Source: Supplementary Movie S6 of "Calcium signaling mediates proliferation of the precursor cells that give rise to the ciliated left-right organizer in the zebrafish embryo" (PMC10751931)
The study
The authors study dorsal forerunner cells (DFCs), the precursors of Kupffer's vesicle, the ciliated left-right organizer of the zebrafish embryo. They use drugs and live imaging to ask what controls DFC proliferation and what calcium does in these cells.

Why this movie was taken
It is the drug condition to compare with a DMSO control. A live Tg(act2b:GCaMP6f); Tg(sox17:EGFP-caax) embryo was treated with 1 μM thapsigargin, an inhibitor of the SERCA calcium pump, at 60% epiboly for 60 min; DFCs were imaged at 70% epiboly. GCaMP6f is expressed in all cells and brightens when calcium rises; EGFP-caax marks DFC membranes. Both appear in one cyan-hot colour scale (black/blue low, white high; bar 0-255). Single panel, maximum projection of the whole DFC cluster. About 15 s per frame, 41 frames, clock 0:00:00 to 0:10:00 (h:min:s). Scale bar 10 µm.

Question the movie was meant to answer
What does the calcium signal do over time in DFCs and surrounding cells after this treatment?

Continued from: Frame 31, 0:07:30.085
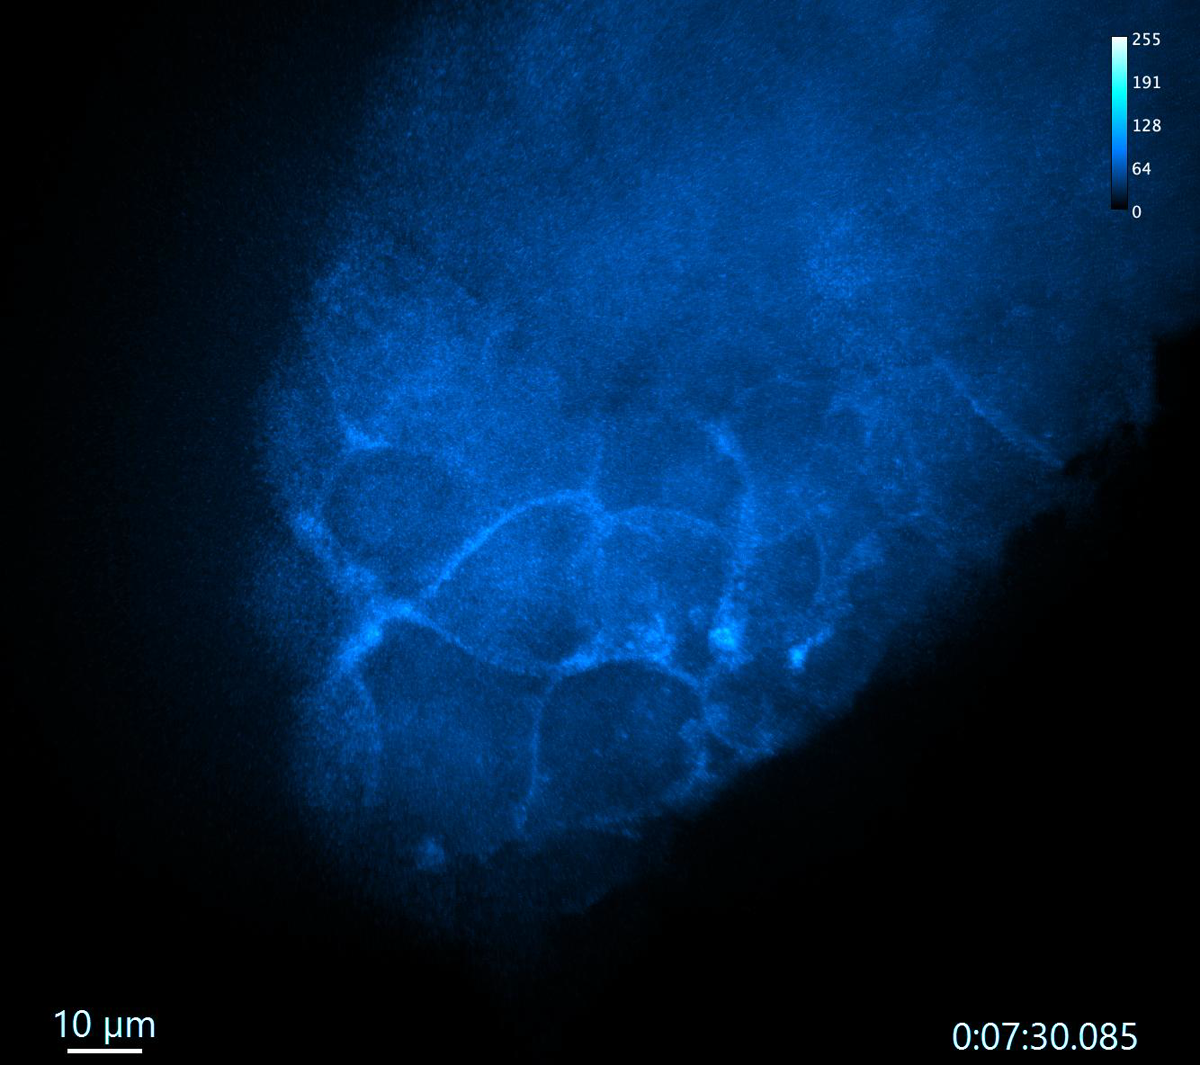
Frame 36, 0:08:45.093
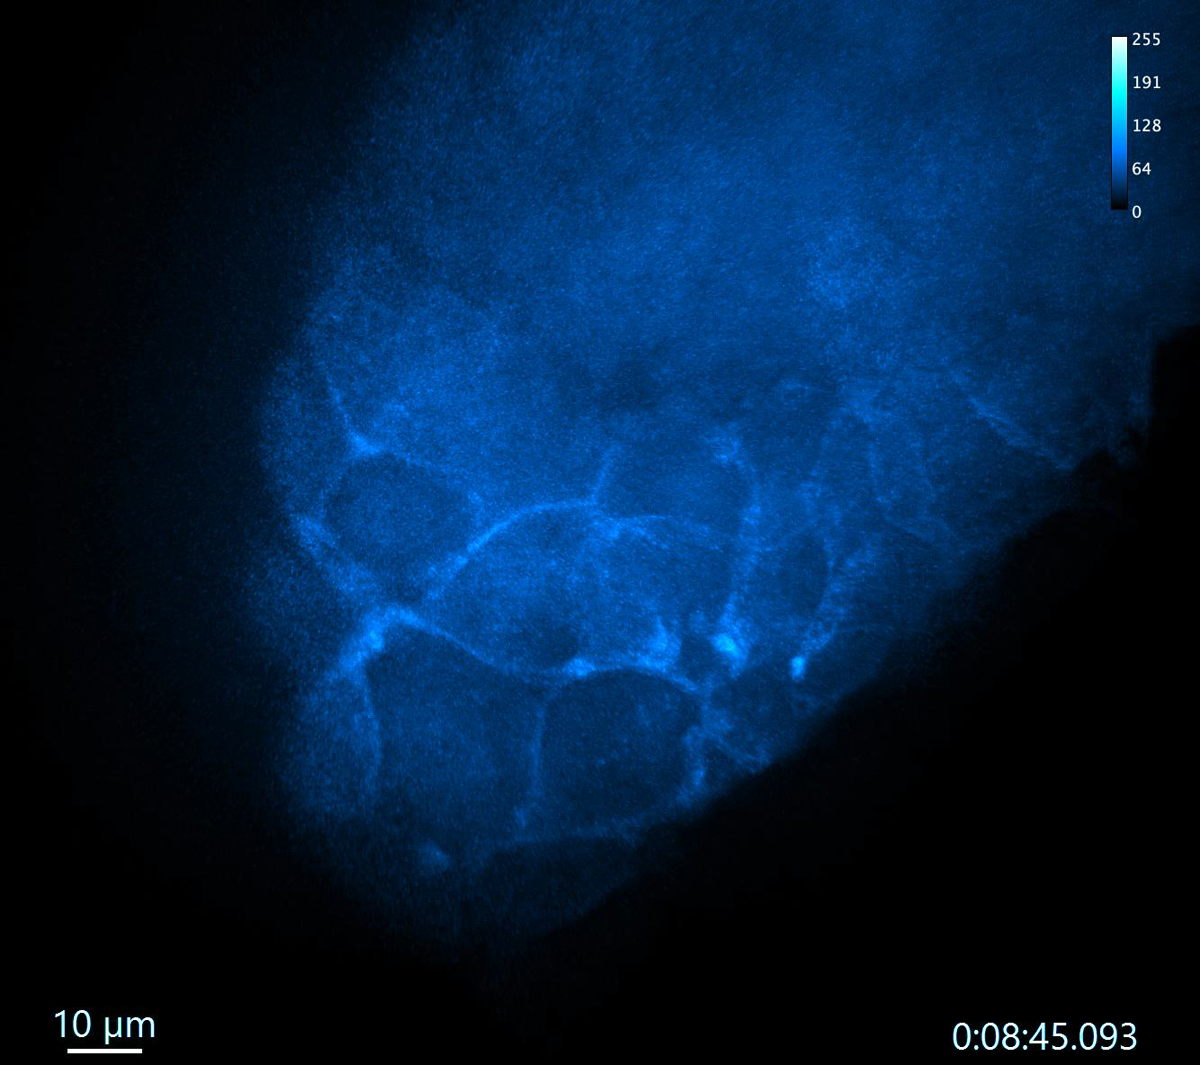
The DFCs and their neighbours remain calcium-quiet through 8 min 45 s: no cell flares, no wave passes, and GCaMP6f dims only marginally. The decline has nearly levelled, as bleaching or calcium settling toward a steady level could both produce. The matching DMSO embryo keeps flashing through this same part of its recording, including within its DFC cluster at 7:00 and 8:00, which makes the quiet here harder to put down to chance and fits depleted stores without proving them.

Membrane remodelling continues meanwhile. The arched upper border of one central DFC flattens and becomes fainter, while its junction with the neighbours holds, suggesting a local change in cortical tension or a tilt out of depth. Between that cell and the bright punctum near the margin, the small dark pocket outlined by membrane since before five minutes simply persists, so it is a stable gap or unlabelled compartment and not a new loosening. The second punctum now ends a longer EGFP-caax strip running away from the margin beside the cluster, strengthening its reading as accumulated membrane. None of these changes is accompanied by a resolved local calcium rise.

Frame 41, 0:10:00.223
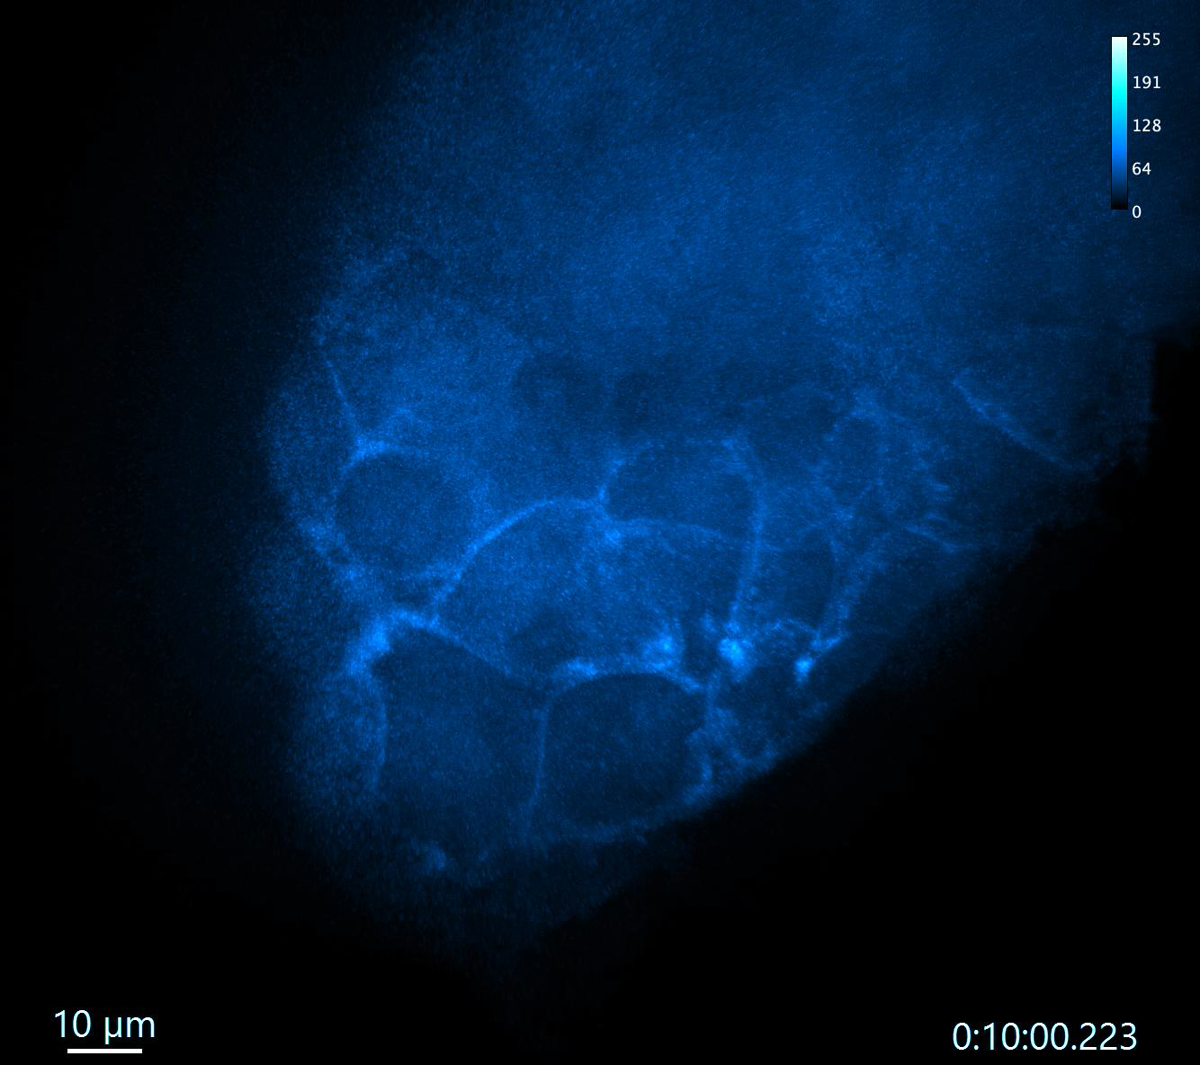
The DFCs and their neighbours end the ten minutes without one resolved calcium flash or wave. GCaMP6f, nearly level before, drops again by about a tenth in these last 75 seconds and ends more than half below its start. The matching DMSO embryo gives at least a dozen whole-cell flashes in ten minutes, in cells around and within or over the DFC cluster, and its overall signal falls only about 5%. The silence after an hour of SERCA block is therefore probably a drug effect, although each condition is one embryo. Stores too empty to release calcium remain the simplest explanation. The much larger fade also suggests that calcium falls from a raised level, unless this embryo was lit more strongly or shifted in depth.

The DFCs keep their junctions while reshaping, and creep only about 4 µm toward the tissue edge over the whole recording. Next to the central cell, on the side away from the margin, a neighbour's open outline gradually closes as a faint border comes to link its two side walls, and the smaller DFC at the cluster's end rounds slightly. Cortical tension could do this, but so could cells shifting in depth as the overlying haze thins. A thin EGFP-caax strand now arches between the two puncta, further supporting membrane accumulation. Over these ten minutes, slow remodelling needs no detectable calcium transient.

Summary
Dorsal forerunner cells (DFCs) form a cohesive cluster that later builds Kupffer's vesicle. SERCA normally refills the ER store that feeds their calcium transients; thapsigargin blocks this, so the store should leak empty. At 0:00:00 the DFCs and surrounding tissue show an intermediate GCaMP6f signal, lower in the DFCs at one end of the cluster. From then to 0:10:00 I resolve no flash or travelling wave. Instead the signal falls by 57%, in steps: about a quarter by 0:02:30, almost level to 0:04:15, a second fall to about 0:06:30, a plateau, and a small drop after 0:08:45. In the first phase EGFP-caax borders keep their contrast while the haze sinks, which favours falling cytosolic calcium over shared bleaching; in the second the borders weaken too, so a depth or optical change probably adds to it. The DFCs stay in contact and creep about 4 µm while their borders bend: a lower cell arches by 0:05:00, and a neighbour of the central DFC regains a closed outline by 0:10:00, perhaps through cortical tension or movement in depth. Changes at the tissue edge are unreliable, because a straight, stationary cut there from about 0:01:00 suggests image masking.

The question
Largely answered for transients. After an hour of thapsigargin, neither DFCs nor surrounding cells show a resolved calcium transient in ten minutes. The DMSO movie, sampled alike, shows at least a dozen whole-cell flashes, in surrounding cells and within or over the DFC cluster, and the cyclopiazonic acid movie shows none that I can resolve. This supports SERCA block silencing the transients, most simply through depleted stores, though with one embryo per condition. Baseline is less certain. Both drug movies open brighter than DMSO and then fade by more than half, while DMSO loses about 5%. That would fit a raised calcium level running down, but depends on matched illumination, expression and depth, which the movies do not show. Events shorter than 15 s, or dim ones hidden in the projection, could be missed.

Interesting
1. The fade is stepwise and far larger than in DMSO, so bleaching alone is a poor explanation. Moderate confidence, limited by unknown imaging settings; test with a ratiometric or red indicator in single optical planes, at matched laser power, from the moment of drug addition.

2. Two EGFP-caax accumulations near the margin persist for ten minutes; one gains a strip, and a strand arches between them by 0:10:00. In other work, DFCs keep focal apical attachments rich in ZO-1 and F-actin to the enveloping layer and yolk syncytial layer (PMC8460252), so these could be attachment sites, or alternatively folds or debris. Persistence is clear, identity is a guess; test with ZO-1 staining or laser cutting.

3. DFC borders reshape without resolved transients, so slow remodelling may not need them under this drug. Moderate confidence in the shape changes, low in their cause, since depth shifts could mimic them. Test with three-dimensional membrane and myosin imaging and a fast, spectrally separate calcium reporter, compared with DMSO.

